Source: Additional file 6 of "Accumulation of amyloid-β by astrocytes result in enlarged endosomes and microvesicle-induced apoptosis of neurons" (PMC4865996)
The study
The authors add amyloid-β42 (Aβ42) protofibrils, a soluble aggregated form, to cultures of mouse brain cells and follow what happens to the protein and to the cells. The co-cultures are differentiated from embryonic day 14 C57/BL6 cortical stem cells and contain astrocytes, neurons and some oligodendrocytes, but not microglia.

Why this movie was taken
To follow the protofibrils in living cells during the 24 h exposure, as a complement to fixed, stained cultures. Single panel: transmitted light (grey) overlaid with red, Aβ42 labelled with HiLyte Fluor 555 (0.1 µM). No cell-type marker; the authors recognise astrocytes by a fried-egg shape, large nuclei and multi-vesicular cytoplasm, and neurons by oval bodies, distinct axons and active migration. The caption gives 30 min to 24 h after addition, one image per 10 min; the file has about 212 distinct frames, more than this needs, so exact frame times are unsure. Scale bar 10 µm.

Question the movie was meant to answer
Where is the labelled Aβ42 relative to the different cell types, and does its signal change over time?

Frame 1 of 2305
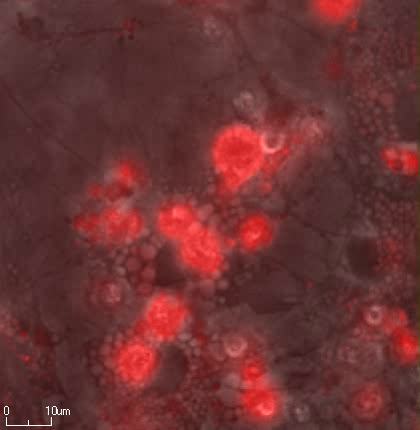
This is a mixed layer of astrocytes, neurons and some oligodendrocytes, with no microglia, so any clearance of protein or debris falls largely to the astrocytes. Astrocytes normally take up extracellular material into endosomes and pass it to lysosomes for degradation. The experiment asks whether they do this with Aβ42 protofibrils, whether neurons take up the protein too, and whether the load is then degraded or stored.

The Aβ42 is already highly concentrated at certain sites in the first image, captioned 30 min after addition. So heavy a load that early is surprising: in a companion recording captioned as starting at 24 h, similar bodies begin weakly labelled and brighten, so how long these cells have been exposed is uncertain. The strongest HiLyte 555 signal sits in rounded bodies about 7–11 µm across, among cytoplasm packed with vesicles around smooth, dark areas that are probably nuclei. That cytoplasm fits the authors' description of astrocytes. Many of its vesicles, roughly 1–3 µm wide, carry only faint signal, which suggests uptake, although out-of-focus glow could contribute.

The bright bodies could be large intracellular deposits, or dying cells and debris that bind Aβ42 on or inside astrocytes. Their cell-like size favours the second; in similar cultures astrocytes engulf whole dead cells and keep them undegraded for days (PMC3312890). A single plane cannot separate these. The thin processes crossing the flatter area, probably neurites, carry little label along most of their length.

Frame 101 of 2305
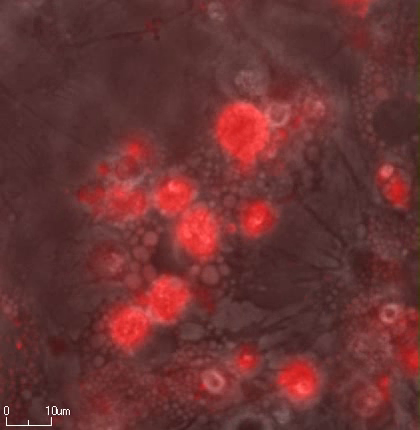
The astrocytes appear to be moving their Aβ42-rich bodies around while clearing little of the label. Over roughly the first hour (four images), most of these bodies keep their size, HiLyte 555 brightness and place around the dark, probably nuclear areas, even as the whole group shifts. Near the bottom, two neighbouring labelled bodies stay about 7 µm apart, then separate to about 12 µm late in the interval. This suggests that each is carried separately, by intracellular transport or by movement of the cell beneath it. It does not establish that they are inside.

The cytoplasm is active too. Weakly labelled or pale vacuoles about 4–5 µm wide become prominent beside the bodies, probably by fusion, swelling or macropinocytosis, although focus could contribute. A thin, scalloped cell edge changes shape nearby, probably a ruffling lamella, which would fit fluid uptake. The probable neurites still show little label. Stable signal fits storage or slow degradation, but the bright bodies are shown at or near the display's ceiling, so modest gain or loss would not show, and the fluorophore could outlast the peptide.

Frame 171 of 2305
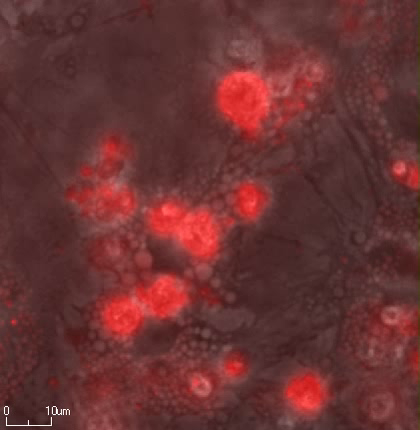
The astrocytes are rearranging their Aβ42 load rather than reducing it. The largest deposit moves about 6–7 µm away from the central group, and the small labelled vesicles, ring-shaped vesicle and granular body beside it travel along. Such joint movement suggests that one cell or cytoplasmic domain carries them all. Behind it, the vesicle-packed cytoplasm draws out into a narrower oblique tract, probably as one astrocyte elongates or two neighbours pull apart.

Within the central group the opposite happens: one deposit travels about 5 µm and comes to abut a nearly stationary neighbour beside the dark, probably nuclear area. Both outlines remain distinct, so this shows clustering, not fusion, and would fit inward transport. The two separating bodies near the bottom are now about 17 µm apart.

HiLyte 555 remains bright throughout, with no clear sign of clearance. The fine processes converging nearby become indistinct, through rearrangement or focus, and those still visible carry little label.

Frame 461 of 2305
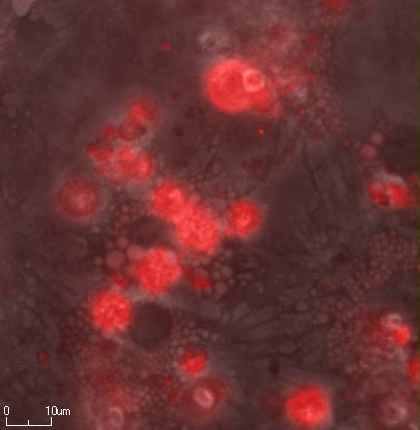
The astrocytes are still redistributing their Aβ42 rather than visibly clearing it: over roughly two to three more hours, the large deposits stay compact and bright with HiLyte 555. The two central bodies remain pressed together but distinct, and a third draws about 3 µm closer. Contact this long without merging suggests stiff, packed contents or separate compartments.

Not all the load converges. The two bodies below the central group move apart by about 4 µm, one staying beside a round, sharply outlined, probable nucleus. The pair near the bottom is now about 27 µm apart, favouring movement in different cells or processes. A weakly labelled body leaves the vesicle cluster and rounds up; it could be a swollen vacuole or a dying cell.

A ring-shaped vesicle appears at the edge of the largest deposit midway through and stays there, perhaps docked or engulfed, though it may only overlap. A small label patch beside another deposit brightens, through concentration or focus. Nearby probable neurites still show little label.

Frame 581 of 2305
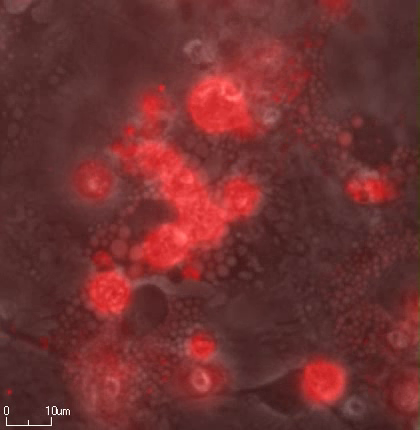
The astrocytes are gathering more of their Aβ42 load around one dark, probably nuclear area. The deposit below it moves up against the central pair in the first half of the interval, and late on the granular cluster above closes its gap. Separate deposits now form a nearly continuous arc. Granular textures and some boundaries persist, so this again looks like clustering rather than fusion. Inward transport along microtubules could do this, but the whole cell layer may also be contracting: the largest deposit reverses its earlier outward course and comes roughly 7 µm closer to the group.

The ring-shaped vesicle rides with that deposit and becomes a crescent at its edge, which favours attachment or engulfment over chance overlap.

Near the bottom, a dark, tapered cell body with a thin process appears late beside a bright deposit, probably a migrating neuron. Its visible cytoplasm carries little label, and contact with the deposit does not show uptake. HiLyte 555 stays bright, with no sign of clearance.

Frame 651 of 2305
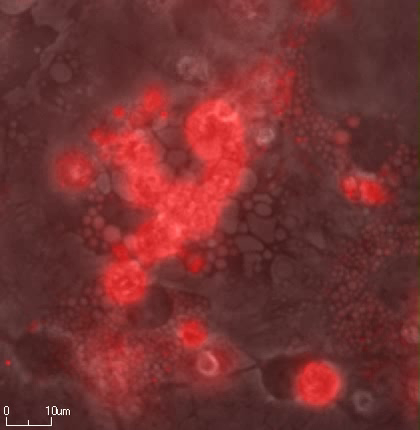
The astrocytes have now joined their largest Aβ42 deposit to the central cluster. It and the deposit on the cluster's near side close most of the gap quickly, in the second half of the interval, and end up in contact. The deposit below also draws in by about 4 µm. Granular outlines persist within the resulting Y-shaped mass, so merging of contents remains unproven. With two of its arms extending away from the dark, probably nuclear area, gathering around a single nucleus looks less complete than I suggested.

Alongside, small vesicles give way to tightly packed vacuoles up to about 5 µm wide, beside the mass and between its arms. They carry little label, so they are probably fluid-filled, perhaps from macropinocytosis, vesicle fusion or lysosomal swelling, rather than released Aβ42; focus may exaggerate the change.

A second dark, tapered cell, probably a migrating neuron, comes in at the lower margin and becomes more oval, with little label. HiLyte 555 stays bright: compaction, not visible clearance.

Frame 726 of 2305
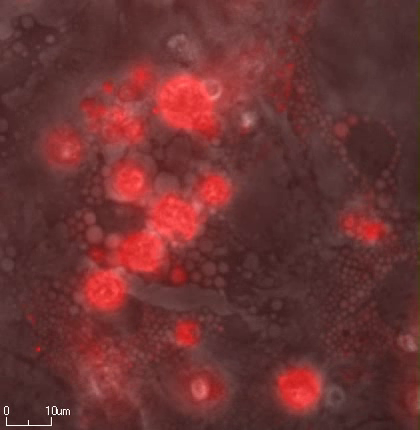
The astrocytes undo the clustering: over about 45 minutes (nominal), the Y-shaped mass comes apart into separate, rounded Aβ42 deposits. The largest breaks from its arm first, its centre going from about 11 to 20 µm from its former neighbour, and the opposite arm splits later. Each deposit emerges compact, granular and bright with HiLyte 555. That argues against fusion and suggests separate compartments or stiff aggregates pulled by motors, or by stretching of the cells beneath. My "compaction" was therefore temporary, not a step toward one store.

Pale vacuoles fill the spaces between separating deposits, while the large packed vacuoles beside the mass give way to smaller ones, through remodelling or focus. The ring-shaped vesicle stays with the largest deposit, now protruding from its edge, so attachment looks likelier than completed engulfment.

The dark, probable neuron near the bottom glides past its neighbouring deposit, from one side to the other within a single image step, then moves on beyond the vesicle-packed astrocyte and out of view. Such active migration fits a neuron. The deposit stays behind, still bright, so close passage brought no visible transfer, and no clearance is evident.

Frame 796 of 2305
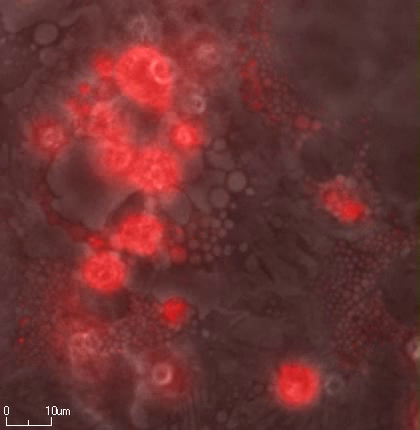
The astrocyte cytoplasm is vacuolating strongly while the Aβ42 load is pushed or pulled into a new arrangement. A pale, smooth compartment roughly 13–17 µm across opens beside the central deposits over about 40 minutes (nominal), replacing small vesicles. Weakly labelled vesicles line its outer rim, and a dark area, possibly the nucleus I inferred there, is reduced to a crescent. It could be a giant vacuole, but a thin cell sheet or a gap between cells is also possible. On the deposits' other side, foam-like vacuoles appear packed edge to edge midway, then look rounder, up to about 5 µm wide. They carry little label, again suggesting fluid.

The central chain splits, its two members going from about 10 to 14 µm apart, while the upper one joins another deposit. Swelling vacuoles could help displace them.

The ring-shaped vesicle now lies wholly within the largest deposit's outline, reviving engulfment as a possibility, although overlap in depth could look identical. HiLyte 555 remains bright, without visible clearance.

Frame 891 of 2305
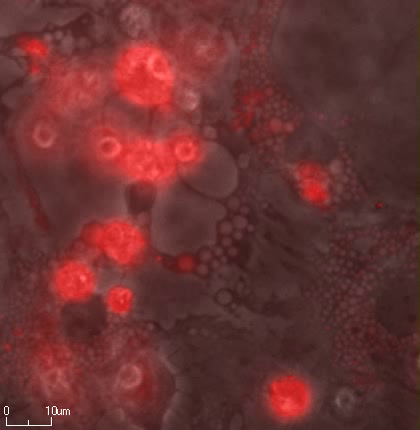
The astrocytes are probably fusing their fluid vacuoles into giant ones while their Aβ42 deposits remain separate. Beside the central deposits, the foam gives way first to several vacuoles about 8–9 µm wide, then to two reaching roughly 12 and 15 µm. Their number falls as their size rises, and the larger keeps a lobed outline, as expected if recently joined compartments have not rounded up. This progression makes focus alone an unlikely explanation. On the deposits' other side, the pale compartment that opened earlier widens to more than 20 µm, so fluid is collecting on both flanks. These spaces carry almost no label, so they may be macropinosomes or swollen endolysosomes, but not main Aβ42 stores. The deposits above and below the larger vacuole move from about 14 to 19 µm apart, consistent with displacement.

The load moves both ways: a small deposit draws from about 16 to 9 µm from the probable nucleus near the bottom, fastest early, while a bright patch leaves the largest deposit's side for the cell layer beyond, ending some 25 µm away. Upper deposits dim but become hazy, suggesting defocus rather than clearance; in-focus deposits stay bright with HiLyte 555.

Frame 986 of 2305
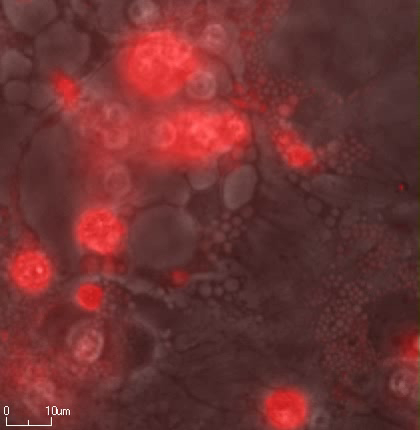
The astrocyte's newer fluid compartment appears first to grow by fusion and then to break up. Early in the interval the two large vacuoles give way to one elongated compartment, which stretches to roughly 30 µm. Late on it is rather abruptly replaced by a round vacuole about 14 µm wide, an oval one about 10 µm long and smaller ones between them. Membrane fission under cell tension could do this, as could partial emptying, though a focal shift may contribute. Both forms carry almost no label. The older pale compartment on the deposits' other side persists throughout, its outer rim lined by a narrow band of cytoplasm, so the break-up is local. More pale compartments become prominent in the upper-left cytoplasm, so vacuolation is not confined to one site.

Meanwhile the Aβ42 deposits spread. The upper chain and the deposit below it go from about 20 to 31 µm apart, and the lower three also separate while staying granular and bright with HiLyte 555. The weak lobe beside one disappears, and faint labelled vesicles lie beneath it later, possibly shed material, though they may simply have been uncovered. The largest deposit looks broader but hazier, so growth is not established. Clearance is still not evident.

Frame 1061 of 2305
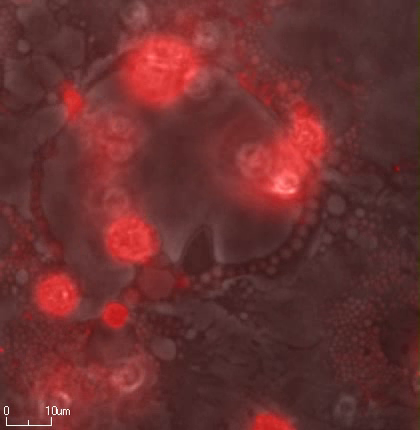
The astrocyte resumes merging its fluid compartments, so the break-up I described last time was temporary or partly a focal effect. Several separate pale lobes below the upper deposits become two, which then open into each other above a dark wedge, probably a remnant of the cytoplasm between them. At the same time they appear to open into the older compartment on the other side: no partition is visible any longer, and one pale space now spans about 57 µm from rim to rim, although hazy deposits overlie its middle. It still carries almost no label. Small, weakly labelled vesicles line its lower rim nearly in single file, as if cytoplasm is being squeezed into a thin shell. This favours a giant vacuole: in another recording from the study, vacuoles in such astrocytes fuse into one of similar scale, leaving spurs of cytoplasm inside. A gap beneath or between cells could still look similar.

The Aβ42 load is displaced with it. The upper chain swings roughly 20 µm, mostly midway, to meet the deposit at the rim, perhaps pushed aside by swelling. The lower three shift together by about 7 µm, probably carried by one cell. A faintly labelled vacuole about 8 µm wide sits among them, so some fluid compartments may hold Aβ42. HiLyte 555 remains bright, without clear clearance.

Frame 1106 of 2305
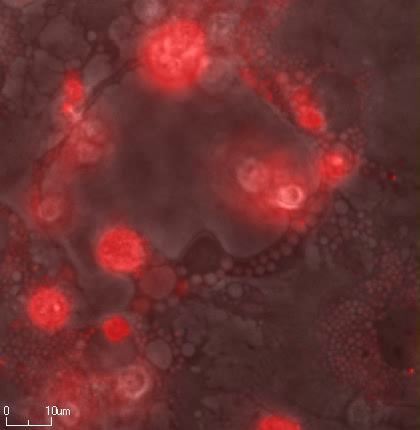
The fluid compartment settles as one continuous space. The dark wedge at its lower rim shortens and broadens from a narrow spike to a low mound, as expected if a partition remnant retracts under membrane tension after merging. As hazy material clears from its left part, the space can be followed across almost 60 µm, little wider than before, so this interval mainly smooths and uncovers it. A vacuole this large is unusual but not excluded by its size, since the authors report giant vacuoles of about 50 µm in these astrocytes; a fluid blister remains possible.

The Aβ42 load shifts toward the periphery within a single image step. A hazy labelled body moves about 15 µm to the left rim, while the deposits above and below move outward by 3–5 µm, consistent with displacement. The right-hand chain splits into compact deposits outside the rim and a blurred body with a ring-shaped vesicle overlapping the space at another depth.

A neighbouring astrocyte keeps small, weakly labelled vesicles around its dark nucleus, so giant vacuolation is not uniform. HiLyte 555 shows no clear clearance.

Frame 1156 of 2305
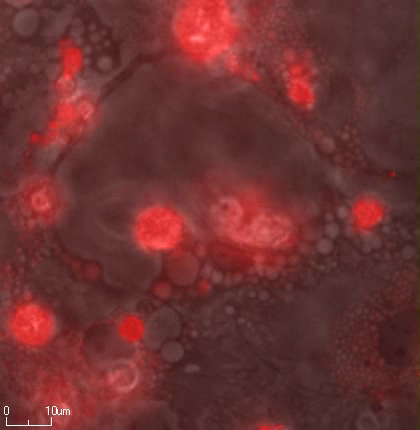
The fluid space in the astrocyte layer holds at about 60 µm wide while its lower outline changes. Early in the interval it takes in the pale lobe at its lower left, and small, faintly labelled vacuoles remain along the rim. A smooth rim with vesicle-bearing cytoplasm pressed against it fits a giant vacuole, although a blister between or under thin cells could look the same. The dark mound at its lower rim becomes a rounded oval before the blurred body obscures it, so it may be a nucleus or cytoplasm rather than the partition remnant I proposed.

Swelling does not explain the Aβ42 movements. The compact lower-left deposit moves stepwise about 9 µm inward and now overlaps the space, while the compact right-hand one moves about 13 µm outward. The blurred, vesicle-bearing body drops toward the lower rim midway. These opposite paths suggest separate cells or membrane sheets carry them, probably at different heights. The body's transient dimming recovers, as expected from defocus, not degradation; HiLyte 555 still shows no clear clearance.

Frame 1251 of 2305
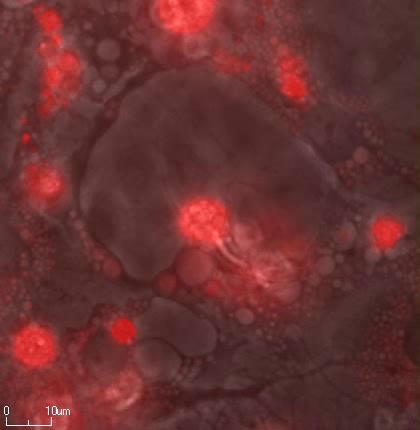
The fluid space rounds up, its width falling from just over 60 to about 56 µm while its left and upper outline becomes smooth and sharp. This suggests membrane-bounded fluid under tension, either a blister or a giant vacuole. It weakens the idea of a simple gap between cells, although focus may sharpen the edge. Just below, two nearly unlabelled vacuoles swell progressively from about 8 and 5 µm to roughly 17 and 10 µm, so local fluid accumulation continues, perhaps with fusion.

The compact Aβ42 deposit travels about 10 µm toward the vesicle-bearing body, in two steps. That body loses its rings, flattens and sinks to the rim, and a narrow, curved strand then appears between the two. The strand could be a membrane fold or tether pulling on them, and it carries too little label to demonstrate transfer. HiLyte 555 there briefly brightens, then becomes diffuse, through spreading or defocus, while compact deposits stay bright. A weakly labelled vacuole about 8 µm wide persists beside them, consistent with some Aβ42 in fluid compartments.

Below these, a thin, dark, branching process appears and thickens, probably a neurite or the leading process of a migrating neuron; it carries little label. Clearance is still not evident.

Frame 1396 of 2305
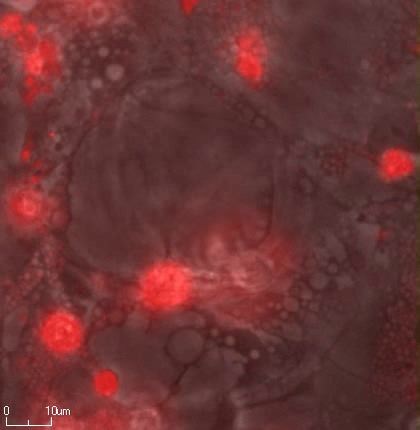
The large fluid space now appears to be shrinking, from about 56 to 45 µm wide. Most of the loss comes in the second half, as the upper-right side retreats and small pale vacuoles become prominent beyond the lower-right rim. Curved folds inside it, some fanning from the compact Aβ42 deposit, suggest a thin, partly slack membrane that is draining or being pulled, though tilt or focus could contribute.

A probable neuron, with a dark body, bright edge and long thin process, moves in from below between the space and the neighbouring vesicle-packed astrocyte, sends the process up toward the deposits, and fades from view late. Its body and process carry little label although labelled cytoplasm lies on both sides, which supports uptake mainly by astrocytes.

The deposit travels about 17 µm to the lower rim in uneven steps. The vesicle-bearing body swings between roughly 15 and 29 µm away while fine strands persist between them, fitting a flexible cell-membrane link. Its rings return and then blur, so the loss I reported was probably defocus. Weakly labelled vesicles briefly line the lower-left rim, strengthening the case for some Aβ42 in fluid compartments. Below, pale vacuoles enlarge, probably by fusion, even as the main space contracts. The largest deposit leaves the field, so its disappearance is not clearance; compact deposits that remain stay bright with HiLyte 555.

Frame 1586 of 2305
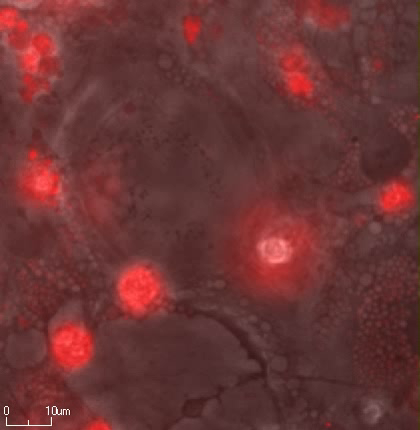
The large fluid compartment holds its size for most of the interval. Its smooth rim stays about 41–45 µm wide, with curved folds and a second rim inside and strands anchored near the compact Aβ42 deposit, as expected of a domed or folded membrane. In the last image the rims and strands fade together, leaving faint arcs around a flatter, finely speckled area. The deposit sharpens in the same step, so the focal plane has probably moved below the dome; real deflation is possible but not established.

Just below, the pale lobes join early into one space, now roughly 44 µm wide, while the round vacuole beside them shrinks away. A branched dark partition, probably thinned cytoplasm, bounds it. It carries little label, so fluid may be shifting between compartments, though no connection is visible.

A weakly labelled oval vacuole about 10 µm long appears at the left rim midway and then blurs, further supporting some Aβ42 in fluid compartments. The ring-bearing body dims and then recovers about 31 µm from the compact deposit, again indicating defocus rather than degradation. Compact deposits keep bright HiLyte 555; clearance is still not evident.

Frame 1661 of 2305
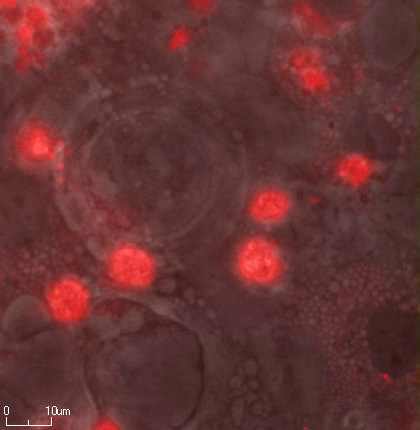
The blurred Aβ42 body resolves early into two granular deposits, which hold contact at about 9–10 µm centre to centre and only late separate to roughly 12–13 µm, each compact and bright with HiLyte 555. Its earlier haze was therefore defocused, stacked deposits rather than spreading or degradation. The upper one shows rings only while blurred, so the "ring-shaped vesicle" I assigned to this body was probably an optical effect. The split again argues against fused contents.

The large fluid space persists: its smooth rim returns to view midway, still about 40 µm wide, which confirms that its fading was mainly a change of focus. Concentric arcs then appear inside it, as expected of a domed or folded membrane, or nested compartments.

Below, the joined space becomes lobed, then a rounder compartment about 26 µm wide with a thin dark border, suggesting re-partitioning, though focus contributes. The neighbouring astrocyte keeps its faintly labelled vesicles packed around a dark, probable nucleus, fitting continued retention; clearance is still not evident.

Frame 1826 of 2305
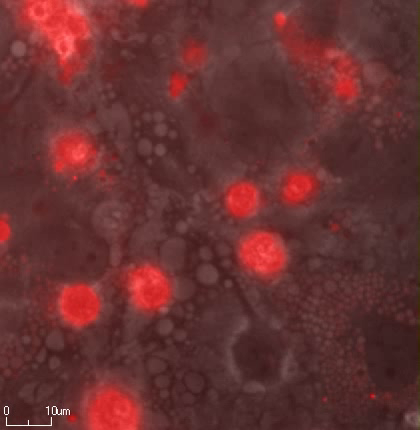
The large fluid compartments collapse or break up, and vacuole-packed cytoplasm takes their place. The lower one loses its dark border early, and the main one's arcs persist until midway before fading. Pale vacuoles about 2–5 µm wide appear first beside the lower-left deposits, then across the former main space. Either the compartments fragment, or a blister drains and exposes the astrocyte cytoplasm beneath; focus could contribute to the latter. A smooth, rounded space nearly 30 µm wide is now clear among the upper deposits, so large compartments have not vanished everywhere.

The Aβ42 deposits regroup without fusing: the right-hand one closes steadily from about 20 to 13 µm from its neighbour, while the lower-left pair shifts but stays about 16 µm apart. A hazy labelled patch drifts across the main space and fades, probably leaving focus, so this is not evidence of degradation; compact deposits stay bright with HiLyte 555.

Late on, a dark cell body with a thin process appears among the vacuoles, probably a migrating neuron; it carries little label despite nearby deposits.

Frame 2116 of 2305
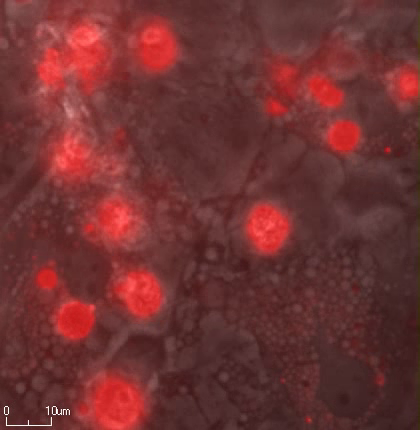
The astrocytes, or the sheets carrying the deposits, are pulling the Aβ42 load apart again, so the regrouping I reported was temporary. Two right-hand deposits travel about 26 and 33 µm past a dark, oval, probable nucleus, with a small labelled vesicle keeping pace nearby. That is roughly 10–15 µm/h, depending on the true image interval, which fits cell movement better than uninterrupted motor transport. One first presses against its lower neighbour, then steadily leaves it about 26 µm behind; the lower-left pair closes to about 11 µm and returns to 16. Contact again brings no fusion.

The neighbouring astrocyte moves the opposite way, keeping faintly labelled vesicles packed around its probable nucleus, which supports retention. Fine-textured cytoplasm replaces the smooth space among the upper deposits, probably by drainage or focus change.

The dark, probable neuron moves up beneath a deposit early and then disappears from view. A small labelled speck touches its edge once but stays behind when the cell goes, so it shows no lasting uptake. A hazy upper-right streak sharpens into a compact, two-lobed deposit; condensation or refocusing could explain this. Compact deposits remain bright with HiLyte 555, without clear clearance.

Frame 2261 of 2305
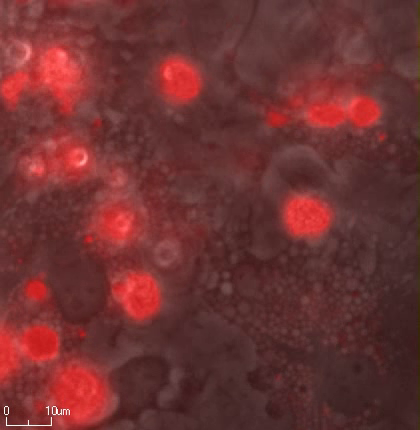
The astrocytes are still stretching and reshuffling their stored Aβ42 near the nominal end of the 24 h. The two lower-left deposits drift together by about 9 µm while the deposit across the dark, probable nucleus barely moves. The gap between the latter and its nearer partner therefore widens from about 16 to 24 µm and exposes more of that nucleus, probably as one astrocyte spreads. A tiny labelled vesicle at the nearer partner's edge separates midway and ends about 9 µm from its centre, suggesting shedding or simple detachment.

The upper-right pair turns about 60° and packs from roughly 10 to 8 µm apart, with its small satellite vesicle keeping pace. The upper of the two loses its two-lobed outline, through consolidation or focus, but the two bodies remain distinct.

The neighbouring astrocyte keeps faintly labelled vesicles around its now blurred, probable nucleus. Compact deposits remain bright with HiLyte 555, so storage with little visible clearance fits best, although fluorophore persistence and single-plane imaging still prevent proof of intact, intracellular Aβ42.

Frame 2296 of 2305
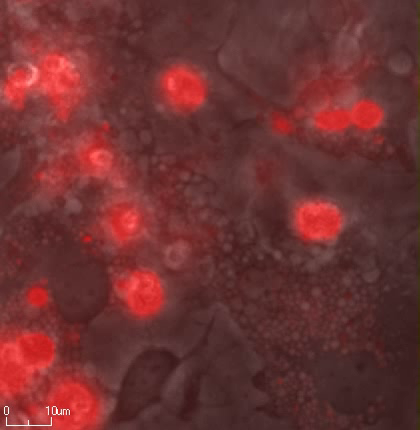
The astrocytes are still shifting and retaining their Aβ42 at the end of the recording. In one image step, a ring-bearing deposit in the upper-left group moves about 5 µm away from its smaller neighbour, which loses its bright centre and becomes a hazy, granular trail. The neighbour could be dispersing into vesicles, but defocus is as likely, so this is not clearance. The deposit beyond the vesicle-packed cytoplasm shifts about 3 µm, while the pale dome beside it gives way to a flatter sheet, probably a relaxing or spreading cell edge.

Near the bottom, an oval, dark body becomes sharply outlined and tapered, beside a thin dark line and membrane folds. It could be a neuron with its process or an astrocyte nucleus under a folded sheet; either way it carries little label.

The neighbouring astrocyte keeps its faintly labelled vesicles around its probable nucleus, and compact deposits stay bright with HiLyte 555. Across the movie, the label remains concentrated in and around vesicle-rich, astrocyte-like cytoplasm, repeatedly rearranged without visible net loss. The bright deposits reach the display's ceiling, however, so partial degradation inside them would not show.

